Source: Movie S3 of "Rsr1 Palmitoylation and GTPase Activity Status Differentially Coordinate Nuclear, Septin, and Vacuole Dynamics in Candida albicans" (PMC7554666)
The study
The authors delete or mutate Rsr1, a Ras-like GTPase involved in directional growth, and examine how the inside of yeast cells and hyphae is organised, including nuclei, septins, septa and vacuoles.

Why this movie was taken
It is one of several time-lapses of living hyphae of the rsr1Δ deletion mutant, made to follow nuclei and the septin ring together. The strain carries Nop1-YFP, a nucleolar protein used to mark nuclei (the movie legends of this series call it Nop1-GFP), and Cdc3-GFP, a septin; both appear green. Calcofluor white (2 µg/ml, shown blue-cyan) stains cell walls and primary septa; newly grown wall does not bind it. Single panel, one hypha. Each frame is a maximum projection of a spinning disk confocal z-stack, taken every 3 min; 21 frames, played at 3 frames per second. No clock or scale bar is visible in the frames checked.

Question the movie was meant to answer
In a hypha lacking Rsr1, what do the individual nuclei do over time, and where are they relative to the septin ring and septa?

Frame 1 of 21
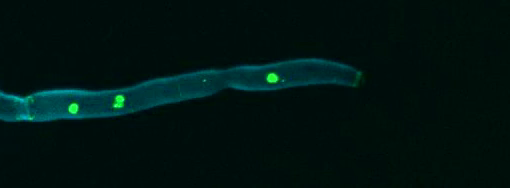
A *Candida albicans* hypha grows by adding wall at its tip, while septins assemble a ring behind the tip that marks where the next septum will form. In wild-type hyphae the nucleus usually divides behind this ring rather than across it; one sister then crosses the ring into the new tip compartment and the other stays behind, so each compartment normally keeps one nucleus (PMC4767323). Rsr1 helps position the Cdc42 polarity machinery, and the movie asks whether nuclei and septin ring stay coordinated without it.

This cell already departs from one nucleus per compartment, which wild type also does occasionally. A septum, marked by calcofluor and flanked by Cdc3, closes the rear of the cell. Between it and the end of the stained wall lie three Nop1 bodies: two near the septum and one much farther forward. The body nearer the middle is two-lobed, perhaps a nucleolus that is splitting or irregularly shaped, and one frame cannot tell which. Nop1 reports nucleoli, so nuclear outlines are inferred. Tiny specks also lie in the cytoplasm; similar ones in wild type were read as nucleolar fragments (PMC4767323).

A very faint line crosses the hypha between the rear pair and the front nucleus. Its signal matches stained wall rather than Cdc3, so it is probably a slight wall thickening, not a septin ring. Cdc3 also forms a band where the stained wall ends, either an apical septin cap or a young ring. Any wall added beyond it would be unstained, so the true tip may lie farther on.

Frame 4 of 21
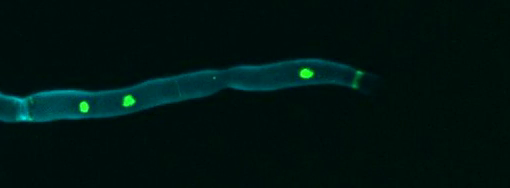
The tip cell now shows a septin ring rather than an apical cap: the Cdc3 band holds its position and sharpens into a bright pair of spots joined across the hypha, while very dim wall appears beyond it. That wall is probably new growth that binds little calcofluor, so the tip has extended past the ring and the ring marks a likely future division site.

The front nucleus heads for that ring. It creeps forward for about 6 min, then advances roughly one hyphal width in the last 3 min, its Nop1 body slightly elongated along the axis. Wild-type nuclei are also mobile before mitosis (PMC4767323), so the approach alone does not show whether this nucleus will divide; in fungi, dynein pulling on cytoplasmic microtubules typically drives such movement, and probably does here.

Both rear nuclei and a Nop1 speck well ahead of them drift forward more slowly, each by about 0.4 hyphal width, which suggests they are carried together with the cytoplasm. The two-lobed Nop1 body has become one more compact body, so it was not dividing. All three nuclei remain behind the ring.

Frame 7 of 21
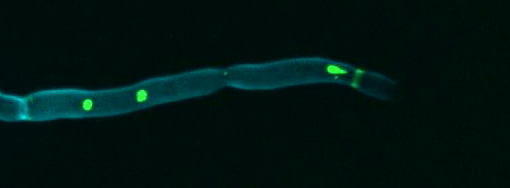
The front nucleus is now being drawn up to the septin ring, probably by force on its leading side. It pauses for about 3 min, then advances roughly half a hyphal width in each of the next two intervals as its Nop1 body stretches into a teardrop pointing at the ring. Dynein pulling on microtubules could cause this taper; an early stage of mitosis is an alternative, but one undivided Nop1 body remains, still behind the ring. A second Nop1 speck lies just ahead of or beside this nucleus, possibly a nucleolar fragment.

The ring stays in place while dim wall lengthens beyond it, confirming that the tip continues to grow and supporting its role as a future division site.

The two rear nuclei now behave differently: the middle one and the speck ahead of it each advance a little under half a hyphal width while the rearmost barely shifts. Equal drift no longer explains all three, although flow that is faster toward the tip still could. The middle Nop1 body fluctuates in shape without dividing. The faint wall line ahead of it is unchanged.

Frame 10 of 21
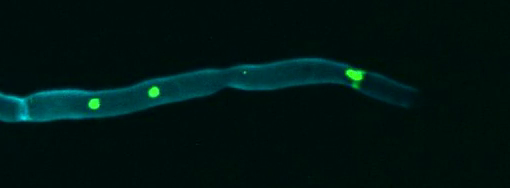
The front nucleus has now reached the septin ring after moving in a stop-and-go way. For about 6 min it barely advances, and its pointed front rounds off while the Nop1 body stays oval along the axis. In the last 3 min it moves about half a hyphal width, until the Nop1 body overlaps the ring along one side. Loss of the point without splitting suggests that the taper was a passing deformation, probably from pulling, rather than nucleolar division. A nucleus waiting at the ring and one about to pass through it would look the same so far. No calcofluor-stained septum is evident at the ring.

The rear nuclei move on a different schedule: both advance mainly in the first 6 min, the middle one farther, then nearly stop as the front nucleus moves. The Nop1 speck ahead of them keeps moving forward through that stop. Forces acting on each nucleus separately probably add to any shared cytoplasmic drift.

Dim wall keeps lengthening beyond the stationary ring, so tip growth continues during nuclear positioning.

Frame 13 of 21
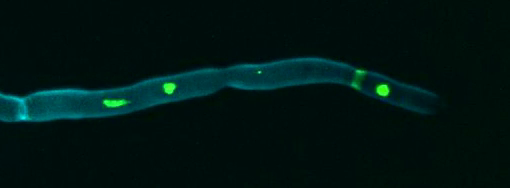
The front nucleus has passed whole through the septin ring without dividing first. Three minutes after reaching the ring, its Nop1 body stretches obliquely through, with most of it already on the tip side. By 6 min it is compact and fully beyond, with no Nop1 body left behind the ring. In wild-type hyphae the nucleus that crosses is normally one sister of a completed division (PMC4767323), so here migration has run ahead of mitosis; the nucleus could still return. It then slows to about the tip's pace, so it is probably following the growing apex.

The Cdc3 ring stays open and in place, with no calcofluor-stained septum, so it lets an undivided nucleus through. All three nuclei remain in one continuous cell, now two behind the ring and one ahead.

The middle nucleus advances steadily and the Nop1 speck ahead of it moves about as far, which fits cytoplasmic drift as a contributor. The rearmost nucleus also creeps forward, and in the last 3 min its Nop1 body abruptly elongates along the hypha. This could be early mitosis or pulling; it is still one body.

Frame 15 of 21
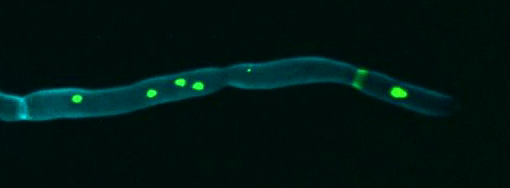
The two rear nuclei are dividing well behind the Cdc3 ring, about one frame apart. The rearmost nucleus's elongation was therefore mitotic: within 3 min its Nop1 body splits into two smaller bodies about two hyphal widths apart. The backward daughter then keeps moving toward the old septum while its sister creeps forward, probably driven by spindle elongation and cytoplasmic microtubule pulling.

The middle Nop1 body becomes two-lobed as its neighbour finishes splitting, then separates into two bodies 3 min later. This time the lobes part, so nucleolar segregation in mitosis is the likely reading. The close timing suggests shared cytoplasmic cell-cycle signals. Dividing behind the ring is not itself abnormal, since wild-type nuclei do so too (PMC4767323); having two do so in one compartment is unusual. The middle nucleus has moved onto the site of the faint wall line and divides there, its leading daughter beyond, so that line is not a closed septum.

The front nucleus remains undivided beyond the ring, pausing and then advancing as an oval body. The cell now holds five full-size Nop1 bodies, four behind the open ring, with no new septum. The forward speck reverses in the last 3 min, weakening uniform forward drift as an explanation.

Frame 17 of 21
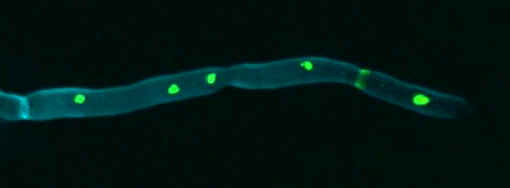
The middle nucleus's two daughters are separating, and one is sent rapidly toward the tip. Most simply traced, the leading daughter covers a little over two hyphal widths in 3 min, then about one and a half more, and is still about two widths behind the Cdc3 ring. Its sister follows far more slowly, its Nop1 body briefly stretched. The lead daughter outruns everything else in the cytoplasm, which points to active transport, probably microtubule-based pulling on that nucleus. The speck turns forward again, moving about one width per 3 min, and the daughter catches up with it; it could be a nucleolar fragment drawn along the same path.

The rearmost nucleus's daughters also spread, to about three and a half hyphal widths apart, but only because the forward one advances; the backward one barely moves near the old septum.

The nucleus beyond the ring keeps pace with the growing tip and remains undivided, so any mitotic signal shared by the rear nuclei has not visibly triggered it. Five nuclei still share one cell, with the ring open and no new septum to separate them.

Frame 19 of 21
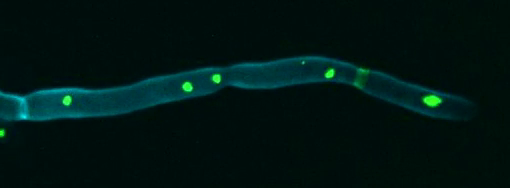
The leading daughter of the middle nucleus has stopped behind the Cdc3 ring. It advances nearly one more hyphal width in 3 min, then slips back slightly, about a width short of the ring. The speck beside it stays put as the nucleus leaves, which favours force acting on the nucleus itself, probably through microtubules, over bulk flow.

The rearmost nucleus's daughters are still separating. The forward one approaches the middle nucleus's trailing daughter, then slows, leaving those non-sisters about one width apart. The backward one moves toward the old septum, mostly in the last 3 min. Spacing therefore reflects independent movements rather than one nucleus per compartment.

The front nucleus moves on toward the tip with a larger, elongated but undivided Nop1 body, as expected if it has not yet shared out its nucleolus. Visible tip extension slows to about a third of its earlier rate. The ring becomes dimmer, broader and more even, with no septum; Nop1 bodies do not fade alongside it, so septin remodelling is likelier than bleaching. Five nuclei still share the cell; the Nop1 body appearing beside the rear septum lies outside its wall.

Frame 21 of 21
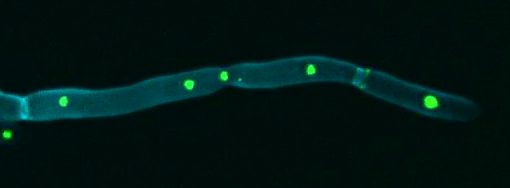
The hypha is now starting septation although neither daughter of a rear division has crossed the ring. Within 3 min the broad Cdc3 band resolves into two bands across the hypha, and by 6 min calcofluor signal strengthens between them and at the rear band. This fits septin-ring splitting with primary septum deposition, so the dimmer, broader ring seen just before was probably the start of that remodelling. In wild type the ring splits after mitosis and after a sister has arrived in the tip compartment (PMC4767323); here the only arrival is an undivided nucleus. The projection cannot show whether the septum is closed.

The rear Nop1 bodies split about 15-18 min before the ring did, so mitotic-exit signals from those distant nuclei may have triggered cytokinesis; this movie does not test that. If the septum closes, it will leave four nuclei behind it and one in the tip compartment.

The lead daughter retreats about two-thirds of a hyphal width from the ring, and a speck behind it moves back too, while its trailing sister edges forward with a second, separate speck just ahead of it. The rearmost nucleus's backward daughter moves back, then partly returns. The front Nop1 body rounds up undivided after a brief forward excursion, with little tip growth.

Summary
A *C. albicans* hypha extends at its tip while septins mark a future septum behind it; in wild type the nucleus usually divides behind that ring and one sister then crosses it (PMC4767323). This rsr1Δ tip cell starts with three Nop1-marked nuclei in one compartment. By 9 min Cdc3 forms a stationary ring while the tip grows beyond it. The front nucleus advances in stops and starts, reaches the ring by 27 min, and by 33 min has passed through undivided, then follows the tip. The rearmost Nop1 body elongates at 36 min and splits by 39 min; the middle one splits by 42 min. Both divide far behind the ring. Their daughters move independently, and one travels rapidly toward the ring but stops about a hyphal width short of it, then backs away, which suggests force on individual nuclei, probably from microtubules. At 57-60 min Cdc3 resolves into two bands with calcofluor between them, so septation is starting with four nuclei behind and one ahead.

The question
In this hypha, mitosis, nuclear passage through the septin ring and septation are no longer matched one to one. The front nucleus migrates to the ring (frames 1-10), passes through before dividing (frames 11-12) and stays undivided to the end. Both rear nuclei divide behind the ring (frames 13-15), as wild-type nuclei do, but none of their four daughters crosses it. Septation then begins (frames 20-21), leaving unequal nuclear numbers. The movie answers clearly for this hypha's nuclear positions, but only partly for rsr1Δ generally: it has no wild-type control, wild-type cells occasionally hold several Nop1 bodies too (PMC4767323), Nop1 shows nucleoli rather than spindles, the origin of the multinucleate state precedes frame 1, and septum closure is not shown. Other rsr1Δ movies of this series show different patterns: in one a nucleus also crosses undivided, then divides beyond the ring and returns a daughter; in others daughters do cross.

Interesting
1. The two rear nuclei divide about 3 min apart, while the front nucleus does not divide and ends with about 2.5 times the Nop1 signal of a daughter. Neighbours may share cell-cycle signals that the front nucleus misses, or it may be delayed or of higher ploidy. The timing is clear; the cause is uncertain. Test with histone, tubulin and cyclin reporters, and measure DNA content.

2. The ring starts to septate 15-18 min after the rear Nop1 bodies split, though no daughter has crossed it and the front nucleus is undivided. In two sibling rsr1Δ movies ring splitting came roughly 6 and 18-20 min after the last division behind the ring. Mitotic-exit signals may travel through the cytoplasm, or a timer may suffice. I am fairly sure of the sequence, not of causation. Test by blocking mitosis, or by imaging a mitotic-exit network reporter with Cdc3 and an actomyosin-ring marker.

3. Visible tip extension falls to roughly a third of its earlier rate over the last 12 min, starting before the ring visibly splits. Secretion may be redirected to the septum; in wild type, part of the Mlc1 signal leaves the tip for the septum during ring separation (PMC4767323). Confidence is moderate for the slowing and low for the cause, because the youngest wall is very dim. Test by imaging exocyst or secretory-vesicle markers alongside a plasma-membrane marker, in wild type and mutant.

